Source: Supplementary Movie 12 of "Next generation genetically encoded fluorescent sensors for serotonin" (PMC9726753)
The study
The authors build a family of genetically encoded serotonin sensors by replacing the third intracellular loop of the human 5-HT1A receptor with circularly permuted GFP, and test them in HEK cells, rat hippocampal slice cultures, mouse brain slices and living mice.

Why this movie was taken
It is part of the test of the original sensor in neurons; a separate control (sham) movie was filmed without serotonin. Organotypic hippocampal slices from Wistar rats carry the sensor under the synapsin promoter, delivered by an AAV injected into CA1 two to three weeks earlier. Green is the sensor's fluorescence, which is meant to report serotonin binding. Serotonin (10 µM) is applied to the bath; the exact moment is not given. Single panel, two-photon raster scanning at 930 nm excitation, 128 × 128 pixels, 470 frames at 7.8 Hz (128 ms per frame, about 1 min in all). No clock or scale bar is printed. The authors measured the cell body membrane and the surrounding neuropil.

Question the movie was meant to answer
Does the sensor's fluorescence change when serotonin is added to the slice, and if so how, when and where?

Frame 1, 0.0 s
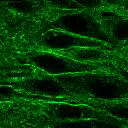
These are neurons of the CA1 region in a cultured hippocampal slice, probably pyramidal cells, whose elongated bodies lie side by side among a dense felt of dendrites and axons, the neuropil. The synapsin promoter restricts the sensor to neurons. As a modified 5-HT1A receptor, it should sit in the plasma membrane with its binding pocket facing outward, and the frame fits this: thin bright lines border the cell bodies. The truly dark ovals inside them are mainly nuclei. The cytoplasm beside the nuclei, for example in the tapering cell's proximal process, glows less than the membranes but well above the nuclei, so some sensor may lie inside the cell, although blur from the membranes above and below contributes. The neuropil glows as a fine grain because it packs many neurite membranes too thin to resolve.

In the intact brain, serotonin comes mainly from raphe axons and acts on CA1 pyramidal cells partly through 5-HT1A receptors, which couple to Gi/o and open GIRK potassium channels, quieting the cell (PMC10144171). Those axons are cut off in slice culture, so resting serotonin is probably low. Bath serotonin should diffuse into the tissue and bind the sensor; the receptor's helices then shift and alter the environment of the circularly permuted GFP chromophore, changing its brightness.

The sensor is already visible, presumably as its unbound baseline glow. A single frame cannot separate expression level from serotonin binding, so the test is whether the same membranes change over time.

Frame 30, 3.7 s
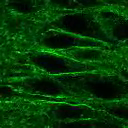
The neurons hold steady over these first seconds: the sensor in the cell body membranes and the surrounding neuropil glows about as it did at the start, with no rise or fall larger than the flicker between frames. The same membranes border the same dark cell bodies, so the cells have not visibly swollen or moved. The changing grain of the neuropil is mostly noise and compression, and should not be read as local serotonin signals.

This stretch most likely shows the sensor's resting state, before serotonin has reached these cells. The binding-induced change in the chromophore should be quick once serotonin arrives, and 10 µM is a high dose for a 5-HT1A-type binding site, so delivery through the bath and diffusion into the tissue would probably set the delay. A steady signal also argues against strong bleaching so far, giving a usable baseline for whatever follows.

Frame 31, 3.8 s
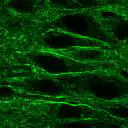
The neurons show no response in this single 128 ms step: the sensor in the cell body membranes and the neuropil keeps its resting glow, and the same membranes still border the same dark cell bodies. The finer grain across the neuropil, and the small bright patch beside one cell body, fit a refresh in video compression plus noise better than serotonin binding. Serotonin arriving from the bath should change the sensor along whole stretches of membrane and hold that change over many frames, not alter isolated points within one.

The sensor is therefore probably still at baseline, though one frame is too short to exclude a slow change just beginning.

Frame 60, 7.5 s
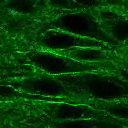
The neurons still show no clear serotonin response over these 3.7 s. The sensor outlines the same cell bodies, and its membrane signal stays bright along most of their borders. If anything, the neuropil and a few membrane stretches, such as the far end of the tapering cell in the upper part of the field, look slightly dimmer by the end. That difference is close to the flicker between frames, and compression is also smoothing the grain, so I would not call it an onset.

A faint loss is still worth following, because binding could lower the fluorescence as well as raise it, if the receptor's movement leaves the chromophore in a less emissive state. Slow bleaching could look the same at this size. Serotonin binding should produce a larger drop, shared by cell body membranes and neuropil, which the sham movie should lack. The cell bodies keep their shape and place, so focus drift is not obvious.

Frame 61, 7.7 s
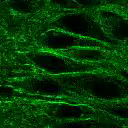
The neurons still show no serotonin response. Over this fraction of a second the sensor keeps outlining the same cell bodies, and the neuropil between them regains its fine grain without becoming clearly brighter or dimmer overall. The membrane at the far end of the tapering cell, which had seemed to fade, is again a continuous line. The slight dimming I noted at 7.5 s therefore now looks more like detail lost to video compression and restored here than early binding or bleaching, either of which would be unlikely to reverse so abruptly.

The sensor is probably still in its resting state, with too little serotonin reaching these membranes to shift it visibly. The nuclei keep their places and stay dark, and the dimmer cytoplasm around them has not brightened, so the neurons have neither moved nor visibly taken sensor in from the surface. The baseline remains usable, and a lasting change shared by membranes and neuropil is still the response to look for.

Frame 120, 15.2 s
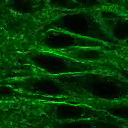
The neurons still show no visible serotonin response, now a quarter of the way through the recording. Through these 7.5 s the sensor keeps a similar glow in the cell body membranes and neuropil. The neuropil looks smoother by the end, but its grain sharpened briefly around 11.5 s and softened again, as it did near 3.8 and 7.7 s. That regular return, every 3.8 s or so, fits video compression, since serotonin binding would not reset on such a schedule.

Either too little serotonin has reached these membranes, or any early response is too small to see by eye. Repeated scanning has caused no obvious progressive bleaching, with the overall glow only about 2% below its start, so a later, larger loss would be harder to blame on it alone. The membranes stay sharp, the nuclei dark and the cytoplasm at its usual dim level, giving no sign that the neurons are swelling, leaving focus or moving much sensor inward. The resting baseline therefore appears to extend to about 15 s.

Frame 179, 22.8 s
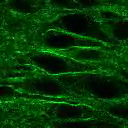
The neurons still give no visible serotonin response, more than a third of the way through the recording. The sensor keeps outlining the same cell bodies over these 7.6 s, and the neuropil around them holds a similar overall glow. Short membrane stretches, such as the tapering cell's upper border and the edges of the cells below it, strengthen and fade from moment to moment, but they do so independently and without lasting. Serotonin spreading through the tissue should instead shift neighbouring membranes together and keep them shifted.

Most of the sensor is therefore probably still unbound, with serotonin not yet delivered or too dilute at this depth, though a change of a few percent could escape the eye. The steady glow also gives no sign of serotonin being released within the slice, as expected if its raphe input is gone. The nuclei stay dark and the cytoplasm around them has not brightened, so no obvious internalisation of the sensor has begun.

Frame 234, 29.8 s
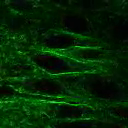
Serotonin now appears to be reaching these neurons, and the sensor answers by going dark. Its glow held until about 27.5 s. By 28.7 s it had lost more than half in the neuropil and around the cell bodies beyond the tapering cell's narrow end, and by 29.8 s the loss had spread around that cell. Its upper border is down by about half at both the narrow tip and the broad end but by only about a quarter in between, while the neuropil past its broad end has lost roughly a third. Membranes and neuropil around the central and lowest cells still glow almost as before.

This advancing edge fits serotonin spreading through the tissue, each membrane dimming as the local concentration rises; the neuropil reached first fell most of the way within about 1.5 s. Binding probably shifts the receptor's helices and leaves the chromophore less emissive, perhaps by favouring its protonated form. Bleaching should not travel as a front, and the surviving outlines are still in place, arguing against large movement or defocus. Internalisation usually takes minutes, and the cytoplasm has not brightened. Light blocked by the added solution remains possible; the sham movie should test that.

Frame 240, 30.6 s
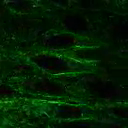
The neurons keep darkening as serotonin probably reaches more of their membranes, and the loss has now crossed to the opposite side of the cell bodies. The neuropil beyond the broad ends of the tapering cell and the cell below it, already a fifth to a third dimmer at 29.8 s, falls to between a third and a half of its baseline by 30.6 s. The membrane along that lower cell's upper border weakens too, while the neuropil beside the lowest cells keeps nearly four fifths of its glow.

That uneven order argues against a sudden drop in laser power or detection, which should dim everything together, though an advancing shadow from the added solution would not. It also makes a single clean front too simple: the central cell's straight lower membrane has lost only about a fifth after neuropil on both sides of the cell row has lost half or more. Its fractional loss is itself smaller, so greater starting brightness does not explain it; serotonin probably reaches the narrow spaces between packed cell bodies later. The dark nuclei keep their places, so the loss fits changing sensor brightness better than movement.

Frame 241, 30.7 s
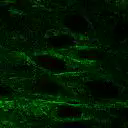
The neurons' sensor is dimmer still, consistent with serotonin occupying more of it, but this 128 ms step is probably not a sudden burst of binding. The neuropil between the middle cells and the bright band beside the lowest cells drops abruptly, and the tapering cell's upper border breaks into faint pieces. The step falls on the 3.8 s compression refresh, so it probably reveals loss accumulated over preceding frames and blurs its true speed.

The refreshed picture still shows an uneven loss, so the order is real and not glow carried over by compression. Neuropil beyond the tapering cell's narrow end has fallen to less than a third of baseline, while that beside the lowest cells and the central cell's lower membrane keep about two thirds. The two neuropil areas started at similar brightness, so later serotonin arrival explains the difference better than higher expression.

Inside the cells the cytoplasm keeps more: the round cell beside the tapering one retains about 70% of its dim cytoplasmic glow amid neuropil reduced to less than a third. A shadow should dim both alike, so this favours a change in sensor exposed to serotonin. The dark nuclei stay in place, and the cytoplasm has not brightened as internalisation would require.

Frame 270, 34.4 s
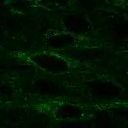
The neurons' sensor dims further and then largely levels off, as expected if serotonin is occupying most of the accessible binding sites. Most of the remaining loss comes by about 32.5 s, strongest in the neuropil beside the lowest cells, which falls from two thirds to about a quarter of its baseline; from then to 34.4 s the tissue changes little. At 10 µM, serotonin should be well above what a 5-HT1A-type site needs, so the plateau probably reflects near-saturation.

The remaining glow has a different pattern. The straight membranes of the central cell and its right-hand neighbour have nearly vanished, and what is left hugs the central cell's nucleus as a rounder ring and fills its cytoplasm and the process leaving it. These places already glowed dimly and have themselves faded, but they keep about 60-70% of their signal where the neuropil keeps about a fifth to a quarter. Losing the bright surface membrane has therefore unmasked a perinuclear pool, probably sensor in the ER or Golgi that bath serotonin does not reach within seconds. The nuclei have not moved, so a shift in depth is not needed to explain the new outline, and internalisation should have brightened the cytoplasm instead of leaving it dimmer.

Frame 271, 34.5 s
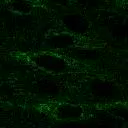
The neurons' sensor stays dim without another large loss, which supports the plateau: serotonin is probably holding most of the accessible sensor in its weakly fluorescent state. This step falls on the next compression refresh. The refresh at 30.7 s uncovered a clear hidden drop, but this one leaves the neuropil only slightly darker, so little further dimming seems to have built up unseen.

Sensor remains brightest in the cytoplasm: in the process leaving the central cell, around its nucleus, and in the cytoplasm beside the lowest cell's nucleus. Denser labelling does not explain this, because the lowest cell's cytoplasm and the neuropil next to it glowed equally before serotonin, yet they now keep about 70% and about 20%. Most of the surviving signal is therefore probably intracellular sensor, sheltered from the bath.

The central cell's perinuclear ring breaks into grains at the refresh and its right-hand neighbour's nucleus is easier to make out, changes of picture detail and not of the cells. The nuclei remain dark, with no visible sign that sensor has newly moved inward.

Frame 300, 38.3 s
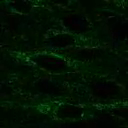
The neurons' sensor stays dim through these 3.8 s, with neither recovery nor further clear loss, so the plateau has now lasted nearly 6 s. That fits bath serotonin remaining around the cells and rebinding as fast as it leaves; a brief shadow or bubble should have let the glow return. A lasting loss of light is also unlikely, because the cytoplasm still keeps 55-70% of its signal where the neuropil keeps about a fifth.

The strip of cytoplasm over the central cell's nucleus becomes a smoother, brighter arc from about 37.0 s, but its average level hardly changes and the neuropil does not brighten with it. Serotonin unbinding should affect the neuropil and surface membranes most, so this is more likely compression than recovery.

The cytoplasm shows no rise, so there is no sign of sensor being taken in. Replacing the third intracellular loop, which native 5-HT1A receptors use to engage G proteins, probably weakens signalling and the internalisation that can follow. The neurons' own 5-HT1A receptors may be quieting them, but this sensor cannot show that.

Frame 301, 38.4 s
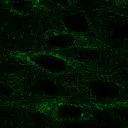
The neurons' sensor stays at its dim plateau, with no visible serotonin binding or unbinding in this 128 ms step. The step falls on another compression refresh, and unlike the one at 30.7 s it uncovers no lasting drop in the cell body membranes or neuropil. The level had therefore probably been steady through the preceding seconds, as expected if serotonin is holding most of the accessible sensor in its weakly fluorescent state.

The smooth arc over the central cell's nucleus breaks back into fainter pieces while the nucleus stays in place, which confirms compression as its likely cause and makes local recovery less likely still. Sensor remains clearest in the process leaving that cell and in the cytoplasm beside the lowest cell's nucleus, the same sites as before. They were no brighter than the surrounding neuropil at baseline, so intracellular sensor that serotonin cannot readily reach fits better than denser labelling or serotonin still arriving.

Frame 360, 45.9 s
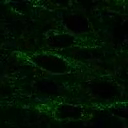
The neurons' sensor stays at its dim plateau for another 7.5 s, so the loss has now held for about 13 s without clear recovery. Serotonin is probably still in the bath, rebinding as fast as it leaves, with the sensor neither visibly adapting nor losing its response. The absence of further obvious fading also argues that bleaching contributes little to the earlier drop.

A thin line under the central cell's nucleus looks more continuous from about 43.4 s and nearly closes the ring at 45.9 s. It is not a new border: averaged over a few seconds the same faint rim of cytoplasm is present throughout the plateau and does not grow steadily brighter, and the neuropil below it does not brighten as it should if serotonin were washing out. The nucleus keeps its size and place, so neither swelling nor a shift in depth is evident, and flicker in a weak signal is enough. The perinuclear cytoplasm stays visible but has not risen, giving no sign of internalisation.

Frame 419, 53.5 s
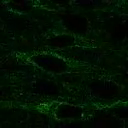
The neurons' sensor stays dim for another 7.6 s, so the plateau has now lasted about 21 s, with neither recovery nor a clear further loss in the cell body membranes or neuropil. Serotonin is probably still occupying most of the accessible sensor. A receptor that adapted, or a bath washing clear, would be expected to let the glow climb back in membranes and neuropil together, though a minute-long recording cannot show whether the response reverses.

The thin line under the central cell's nucleus thins, breaks and partly returns while the nucleus keeps its size and place, as expected of flicker in a weak signal. Two slow changes are more lasting: the cytoplasm beside the lowest cell's nucleus brightens by roughly a tenth, while the process leaving the central cell fades by about as much. Their opposite directions fit a very slight tilt or depth drift, or movement of organelles, better than serotonin leaving or sensor entering all the cells. Internalisation is also expected to be slower: in cultured hippocampal neurons another receptor, muscarinic M2, formed internal clusters only about 6 min after its agonist (PMC6283979).

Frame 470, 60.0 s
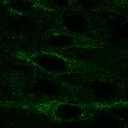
The neurons' sensor stays at its dim plateau to the end of the recording, so the loss has lasted more than 27 s with no clear recovery or further drop. Serotonin probably remains around the cells, keeping most of the accessible sensor bound and weakly fluorescent. The ring around the central cell's nucleus is again nearly complete at 60.0 s, but the nucleus keeps its size and the surrounding neuropil does not brighten, so this looks like flicker in perinuclear sensor and not unbinding.

The movie therefore answers its question with a decrease: after about 28 s of steady baseline, sensor in cell body membranes and neuropil darkened over roughly 4 to 5 s and stayed dark. Neuropil ends at about a fifth to a quarter of its displayed baseline and most surface membrane at about 30%, whereas cytoplasm keeps roughly half to three quarters. That time course probably reflects serotonin's arrival in the tissue more than the sensor's own, faster switching. The sham recording of the same neurons stays bright throughout, so scanning alone does not cause the loss. What this movie cannot show is reversibility; washout would test that.

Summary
These CA1 neurons carry a modified 5-HT1A receptor whose third intracellular loop is circularly permuted GFP. Serotonin binding outside the cell should shift the receptor and change the chromophore's brightness. For about 28 s the neurons held a steady baseline, with long, thin membranes edging cell bodies and proximal dendrites amid glowing neuropil. The sensor then dimmed, first beyond the tapering cell's narrow end and last in the membranes between the packed cell bodies and the neuropil beside the lowest cells. About 90% of the loss was over by 32.5 s, and the glow stayed low to 60.0 s, with little further change. Bound sensor is therefore probably the dimmer form, and continued serotonin exposure would keep it so.

The loss is not equal everywhere. Neuropil ends at about a fifth to a quarter of its displayed baseline and most surface membrane at about 30%, while the cytoplasm around the nuclei keeps roughly half to three quarters. The rings and filled processes of the late frames are therefore an intracellular pool that was already there, unmasked when the surface sensor went dark.

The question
The fluorescence falls. Baseline frames at 0.0 and 7.7 s look alike, 30.6 s catches the loss partway, and 38.3 and 60.0 s show the lasting low level. The drop begins near 28 s, takes roughly 4 to 5 s across the field but only about 1 to 3 s in any one patch of neuropil, and affects both cell body membranes and neuropil.

The movie answers direction, time course and place clearly. The sham movie shows the same neurons holding their glow for the full minute, so scanning and bleaching are not the cause. Dimming of surface sensor around better-preserved cytoplasm argues against blocked light or lost focus. The application time is not marked, so the delay from adding serotonin is unknown. Washout would be needed to establish reversibility, and raw traces to replace these displayed brightness values with a true percentage change.

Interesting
First, the glow left at 38.3 and 60.0 s hugs the nuclei and fills proximal cytoplasm. It is probably sensor in the ER or Golgi, which serotonin reaches poorly; very likely intracellular, less certain which organelle. The authors' movie of the same sensor in HEK cells behaves alike: after serotonin, strongly labelled interiors keep about 84% of their glow while the cell edge falls to about 42%. Depth shift is unlikely because the image stays in register, and rapid internalisation is unlikely because cytoplasm dims at the drop. An ER marker or a membrane-permeant agonist would test this.

Second, dimming crossed the tissue in about 3 s, with neuropil beside the lowest cells among the last to fade although it started at much the same brightness as neuropil that faded early. This probably reflects serotonin delivery; fairly likely, and a moving shadow should have darkened the cytoplasm just as much. Membranes inside the cell row also lagged the neuropil on both sides, perhaps because diffusion between packed cell bodies is slower. Moving the inlet should reverse the order, and a co-applied inert dye would track delivery.

Third, the large loss from a steady baseline suggests little sensor was occupied beforehand, as expected with raphe axons cut; moderately likely, since serum-derived serotonin could still contribute. If a 5-HT1A antagonist such as WAY-100635 binds the sensor without dimming it, baseline brightening would reveal resting serotonin.

